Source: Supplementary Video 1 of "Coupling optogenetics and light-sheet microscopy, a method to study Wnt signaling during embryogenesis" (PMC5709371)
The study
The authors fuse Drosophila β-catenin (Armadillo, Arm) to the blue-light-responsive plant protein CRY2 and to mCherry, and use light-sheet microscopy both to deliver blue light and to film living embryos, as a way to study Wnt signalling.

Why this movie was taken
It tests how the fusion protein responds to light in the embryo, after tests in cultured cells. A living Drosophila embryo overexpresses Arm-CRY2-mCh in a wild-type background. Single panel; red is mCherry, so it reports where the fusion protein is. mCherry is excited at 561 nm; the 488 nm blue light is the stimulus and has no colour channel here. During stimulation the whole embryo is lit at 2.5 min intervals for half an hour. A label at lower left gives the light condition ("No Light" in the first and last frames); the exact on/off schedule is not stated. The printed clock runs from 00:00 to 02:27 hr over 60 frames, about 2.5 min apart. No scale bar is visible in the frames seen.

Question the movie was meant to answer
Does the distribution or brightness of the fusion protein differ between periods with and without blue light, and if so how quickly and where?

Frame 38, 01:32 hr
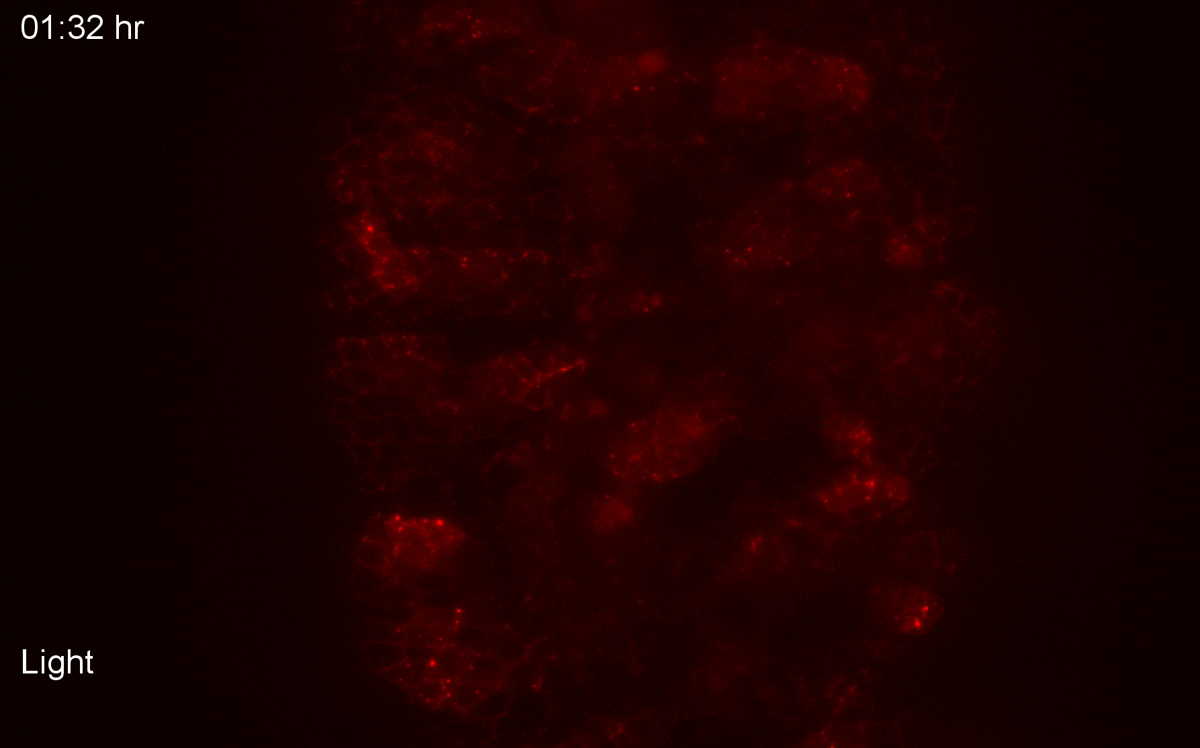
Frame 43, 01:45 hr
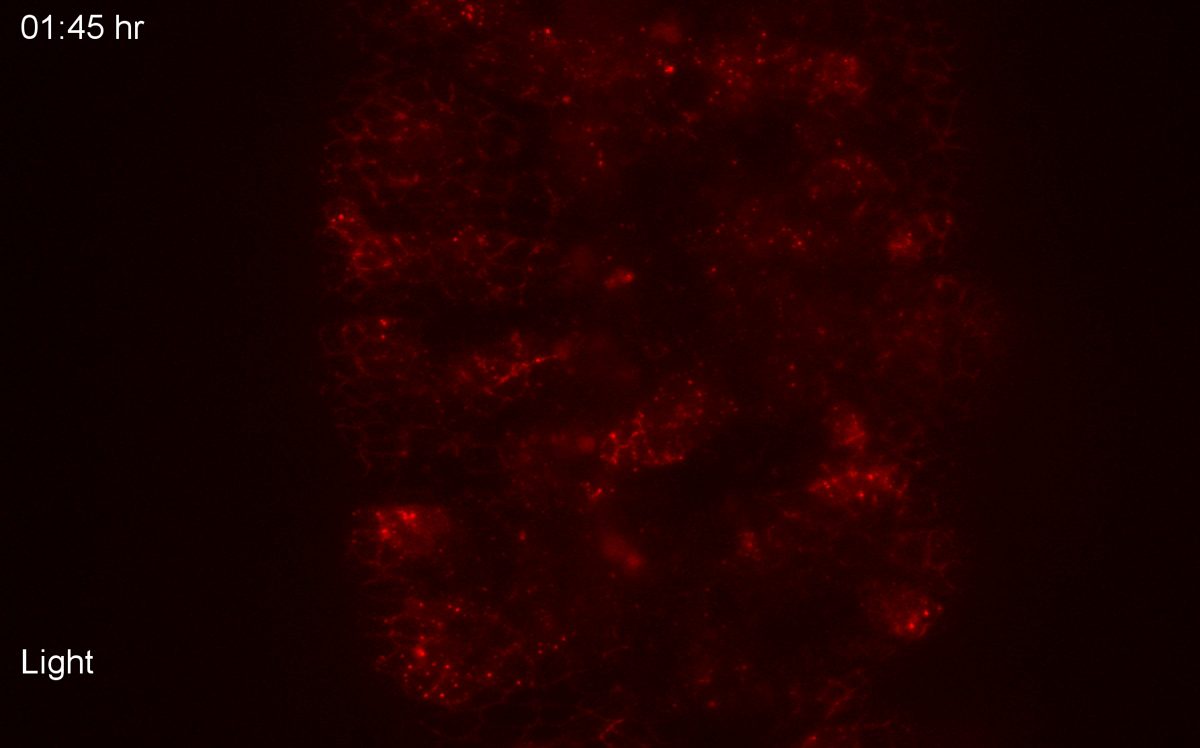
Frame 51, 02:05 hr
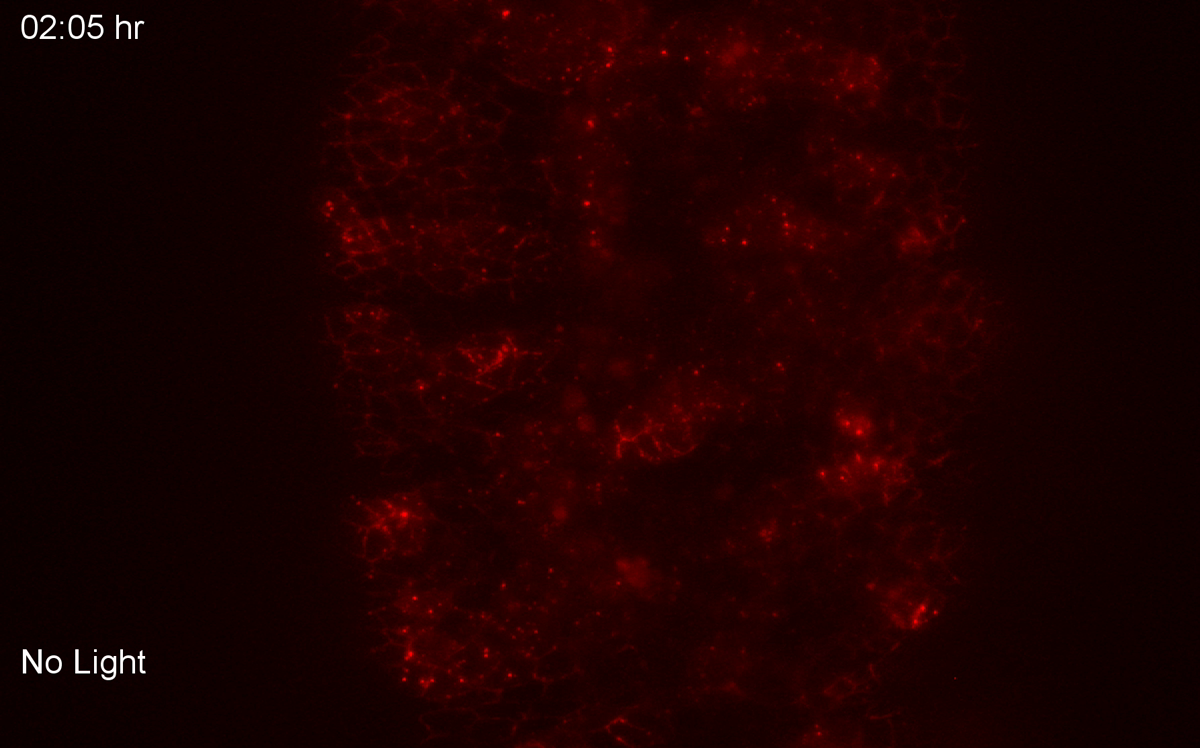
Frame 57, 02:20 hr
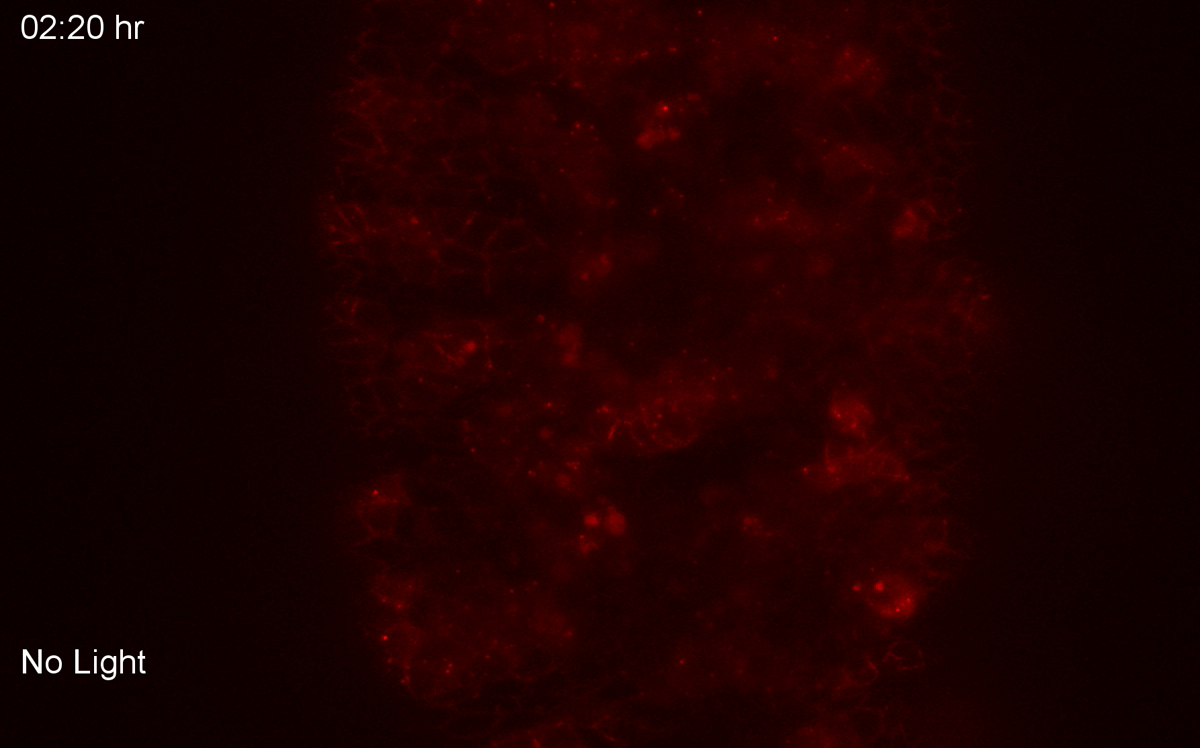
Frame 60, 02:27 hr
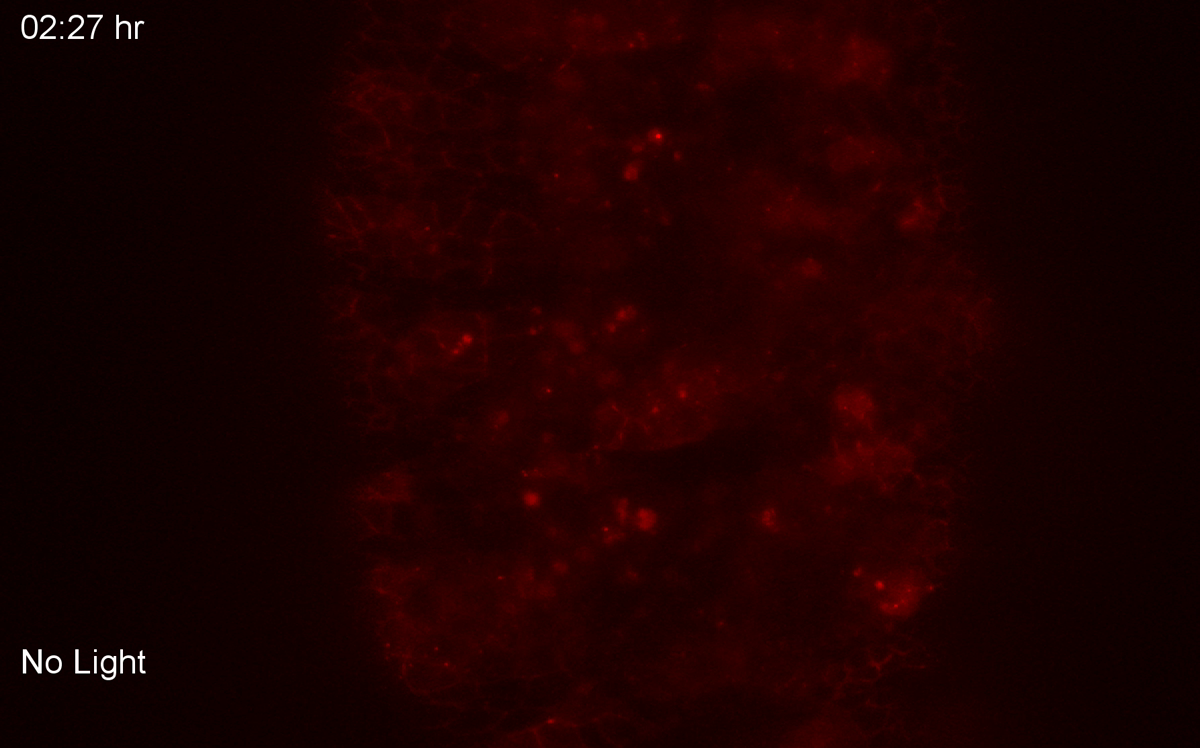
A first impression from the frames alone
Rounded bright bodies travel independently of the epithelium and stay bright in darkness while clusters dissolve. A blurred rounded pair moves against nearby tissue from about 01:37. By 02:12 to 02:27 several sharp round bodies, some paired, change position beside almost stationary epithelial groups. They are larger than puncta and do not fade with them. Hemocytes moving along the midline with engulfed expressing cells fit, but extruded dying cells carried by flow would also fit. If they are corpses, repeated light or overexpression may be killing cells.

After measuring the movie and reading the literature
Bright round bodies move near embryo midline
In one filmed fly embryo, a few round red bodies near the midline shift against the surrounding tissue and stay bright after the light-made clusters fade, which fits blood cells carrying red material, although no blood-cell or cell-death marker was used.

What cannot be settled comes first. No hemocyte marker, death marker or matched unlit wild-type embryo exists here, so the identity and origin of the bodies are inferred. All motion data come from one embryo.

Seen: after the second light period, small light-made puncta in the midline strip fall from 137 in frame 49 to 14 in frame 60, while 3-7 larger round bodies remain in each frame. Four of four late bodies measured in darkness end within 5% of their starting signal or above it, but they were chosen for being visible at the end. Most are about 2-4 um across by a borrowed scale bar.

In frames 57-60, 7 of 8 linked midline blobs moved more than 15 px against tissue, compared with 2 of 5 on the flank; without two doubtful links it is 5 of 6. Frames 54-57 give 4 of 7 against 2 of 12. Frames 39-43 give only 2 of 6 against 4 of 21, so early independent motion rests on one pair and one small body followed by hand. Only 8 of 20 midline blobs at frame 57 could be linked to the end. One group of two kept its spacing (22-23 px); the other widened from about 35 to 46 px. Some bodies come into focus late, so focus adds to the impression of new, sharp bodies.

The likely carrier is the hemocyte (about 70%). Macrophages disperse ventrally and clear corpses at these stages, and their vacuoles typically hold apoptotic cells. Engulfed corpses (about 50%) are not distinguished from the hemocytes' own transgene product held in lysosomes or stable aggregates, since the driver is ubiquitous. Loose corpses moved by fluid or tissue remain possible (about 20%).

The suggestion that light may be killing cells is not supported. Video 2A, kept without blue light, gains similar-looking bodies, although its embryo is a rescued arm mutant and the count includes other structures. Light is therefore not required for such bodies; an added effect of light, or of overexpression, is untested. Similar bodies appear in 4 of 5 other movies by eye; their motion was tested in none.

The paper partly covers this. It says mCherry builds up in hemocytes at late stages because puncta do not disaggregate, and Fig. 1D shows the bodies without comment. Figs 2E and 3 show comparable bright spots. What is left is a detail and a caution: residual bright signal near the midline in darkness should not be counted as failed cluster reversal in the epithelium.

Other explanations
1) Hemocytes holding their own expressed Arm-CRY2-mCh in lysosomes or irreversible aggregates, without engulfment, about 20% (part of the 70%): ubiquitous driver, and the paper blames puncta that do not disaggregate. Not excluded. 2) Extruded corpses drifting in fluid or pushed by tissue, about 20%: round shapes and a widening top group fit; differing directions and cell-like outlines speak against it, not decisively. 3) Focus, projection or mislinking producing apparent motion, about 10% as the whole story: late sharpening and 8 of 20 linked support it, but bodies near y=515 are followed clearly by eye. 4) Light or overexpression killing cells as the source: light is not required for similar-looking bodies (dark Video 2A), but an added effect of light, or of overexpression, is untested. 5) Epithelial CRY2 clusters that do not dissolve, under 5% for the moving bodies, though likely for some stationary blobs.

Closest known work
Nearest: PMC5709371 (source, opened): same construct, names late mCh buildup in hemocytes; does not track bodies. PMC7612538 (passages opened): motile macrophages dispersing ventrally at stages 12-16 and clearing corpses, with a death reporter. PMC7428013 (passages opened): ventral-midline macrophages whose vacuoles typically hold apoptotic cells. PMC5844306 (passages opened): mCherry-labelled plasmatocyte tools. PMC10952863 opened by keyword only, no match. PMC7262594 and PMC2830251 seen as search hits only. Left as new: only that in Supplementary Video 1 some bodies already move and persist within 2.5 h, alongside cluster reversal; a detail of a known process.

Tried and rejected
Whole-field drift as the cause of late motion (tissue shift 2, -6 px over frames 57-60). Light as a requirement (dark Video 2A). A rise in body number after light: not shown, 2-9 per frame in light and 3-7 after. Fixed spacing as a general feature: rejected, 1 of 2 groups. Early-window motion as a general feature: not supported, 2 of 6. The central patch template was unreliable (match as low as 0.45), so flank tissue was the reference. The label in a check prints threshold 12 but the code used 20.

